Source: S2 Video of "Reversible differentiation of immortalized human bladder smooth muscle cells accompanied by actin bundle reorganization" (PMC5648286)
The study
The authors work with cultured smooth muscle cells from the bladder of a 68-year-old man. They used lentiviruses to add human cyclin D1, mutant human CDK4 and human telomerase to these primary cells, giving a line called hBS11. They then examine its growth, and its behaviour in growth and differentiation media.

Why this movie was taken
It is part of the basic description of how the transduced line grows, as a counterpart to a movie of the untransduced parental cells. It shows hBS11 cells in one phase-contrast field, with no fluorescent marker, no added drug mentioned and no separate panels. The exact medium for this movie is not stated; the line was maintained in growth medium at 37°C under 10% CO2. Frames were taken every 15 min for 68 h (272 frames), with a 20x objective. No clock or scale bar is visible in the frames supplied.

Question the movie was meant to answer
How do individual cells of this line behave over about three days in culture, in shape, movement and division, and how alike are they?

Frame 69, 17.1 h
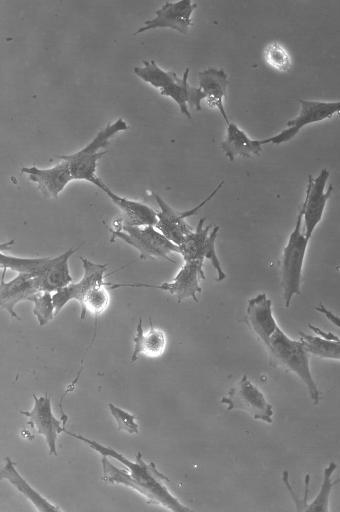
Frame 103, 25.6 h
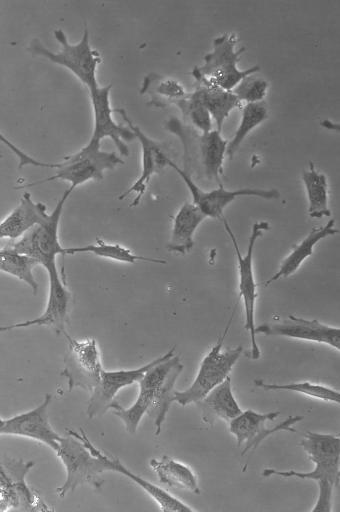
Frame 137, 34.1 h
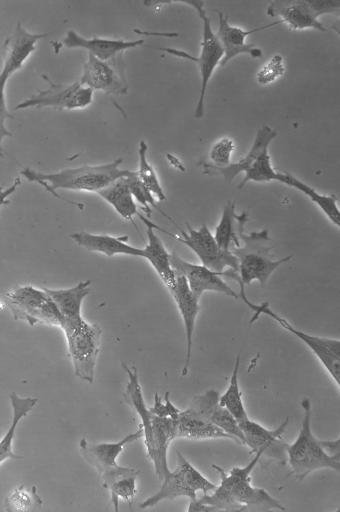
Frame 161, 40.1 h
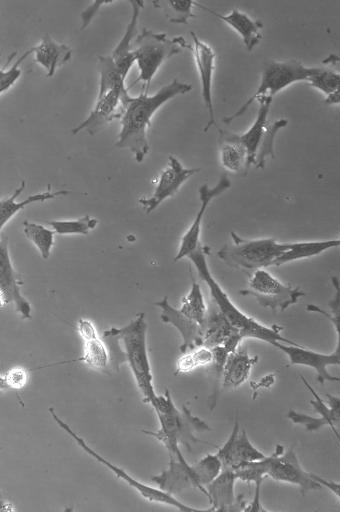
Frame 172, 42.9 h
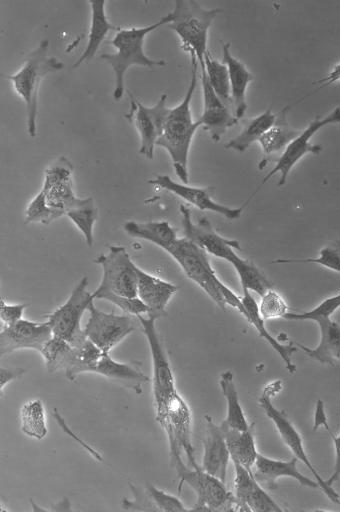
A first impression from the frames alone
Division bursts may recur about every 22-24 h, as if cohorts repeat. The earlier notes place divisions at about 13-21, 36-45 and 59-68 h, with a second set at about 27-32 and 50-56 h. Lulls fall near 22-27 and 46-50 h. Each burst lies roughly 22-24 h after its predecessor, and the first likely division near 3-4 h is followed by events near 27 and 50 h. About 12 starting cells and nearly 80 apparent divisions would give about 2.9 doublings in 68 h, or about 23 h each, if edge traffic is neglected. These two rough estimates agree. From established knowledge, sisters often share cycle times, so a sparse founder population could keep a cohort pattern. Circadian gating of division or a daily incubator disturbance could look the same. Bunching was noted before, but this recurrence was not. Only three periods are covered, and divisions continue at 56-59 h, so chance remains likely.

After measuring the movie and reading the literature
Cell divisions loosely bunch, probably from few founders
In one three-day film of an immortalised bladder muscle line, 73 of 77 logged divisions fell into five loose groups, but they recur no more regularly than about a dozen independent starting cells would often give, and no gap separates the last two groups.

The tests that would settle this could not be completed. Lineage tracking failed because cells crossed and clustered, and no second field or clock reporter exists. What follows concerns timing in one field; cause is inferred.

I viewed every frame and checked each rounding-and-splitting event in close-up strips, logging 77 divisions and 11 uncertain ones. An automatic search added at most one.

The bunching is visible. After four early divisions, the other 73 of 77 fall into groups centred at 16, 29, 41, 53 and 62.5 h, and no accepted division lies between 32.75 and 36.5 h. Alternate groups are 24.5, 23.8 and 21.9 h apart, near the claimed 22-24 h. But adjacent groups are only 9.5-13 h apart and the last two run together, so the final recurrence depends on where a boundary is drawn.

Statistically it is weak. The preferred period is 21.5 h with a fitted trend and 14 h if the rate follows cell number; global p is 0.09-0.19. Autocorrelation near 25 h reaches 0.51, pointwise p near 0.03, from under three cycles. The 57 interior events look more periodic (20.5 h, p = 0.0125), but that subset was chosen afterwards.

A dozen independent cells, each dividing about every 22 h, must produce recurring groups for a few generations. In simulation they equalled the observed autocorrelation in about 38% of runs and the periodogram peak in 40%. A common cue is not required. A single daily gate fits poorly, because two nearly opposite groups occur each day.

This account has weaknesses. With the paper's 18.0 +/- 3.2 h cycle only about 3-4% of simulated runs reach the autocorrelation, and they make about 170 divisions, twice what I logged. Even the 22 h model makes about 100. Divisions per cell fell from 1.39 to 0.43 per day, so steady cycling is too simple. Interior events match founders in only 2-9% of runs, and divisions close in time were not close in space. Slower or idle cells, edge exchange, missed events, or the paper's preference for completed short cycles may explain the differences; none was tested.

The near-23 h doubling is roughly supported by eye counts of 13 to about 100 cells, though events per cell-hour give 24-28 h.

The paper reports cycle length but not recurrence in what I read. Blurring division waves and sister correlations are established. I judge this probably ordinary founder noise, of low interest.

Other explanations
1. Plain chance with no cycle structure: about 15%. Global p 0.09-0.25 cannot exclude it, though bunching p is 0.005-0.014 under two of three trends.
2. Inherited cohorts, with sisters or cousins sharing cycle times beyond founder noise: about 13%. For: sister correlation of 0.73 is published (PMC6299096); two adjacent cells divided at 15.5 and 16.5 h, but their shared birth is not filmed. Against: founder noise suffices with no sister correlation (37.5% of runs), and there is no space-time clustering. Untested by lineage.
3. Circadian gating or a daily incubator cue: about 5%. For: alternate groups are 22-24.5 h apart. Against: one daily gate predicts one group a day, but there are two a day in the same field, nearly in antiphase, and intervals shorten to 21.9 h. Untested by reporter or second field.
4. Detection artefact or unequal detection as the main cause: about 7%. For: crowding after 50 h may hide events, edges cut some, logging was by one unblinded reader. Against: every accepted event was checked in strips and the blob search added at most one.

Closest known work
Nearest, PMC10313040 (opened, passages): after a block, HeLa cells lose synchrony at a rate set mainly by variability of cycle length. Same: division cohorts that blur. Differs: imposed synchrony, large populations. Left as new: only that an unsynchronised sparse field of this line shows loose groups, which founder noise would give.

PMC6299096 (opened, passages): colon cancer sisters correlate at 0.73 and cousins at 0.34 in intermitotic time, modelled with a clock. Same: shared timing could make cohorts. Differs: tracked lineages.

PMC4299496 (opened, passages): NIH3T3 circadian and cell cycles lock 1:1, the cell cycle mainly driving the clock. Same: near-daily division. Differs: clock reporter.

PMC13624361 (abstract opening only): possible synchronisation in untreated MDA-MB-468 lineages. Same kind of claim, different cells.

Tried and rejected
Automatic blob counting as a mitosis counter: halos, debris and refractile spindles dominated. Optical-flow backtracking for cycle times: most tracks left the cell; a few continuous-looking links (14, about 23 and 25 h) were not used as evidence, and links near 10 h were treated as swaps. Sister and cousin correlations therefore could not be computed. S1 and S8 as tests of recurrence. Literature search was limited to four queries.

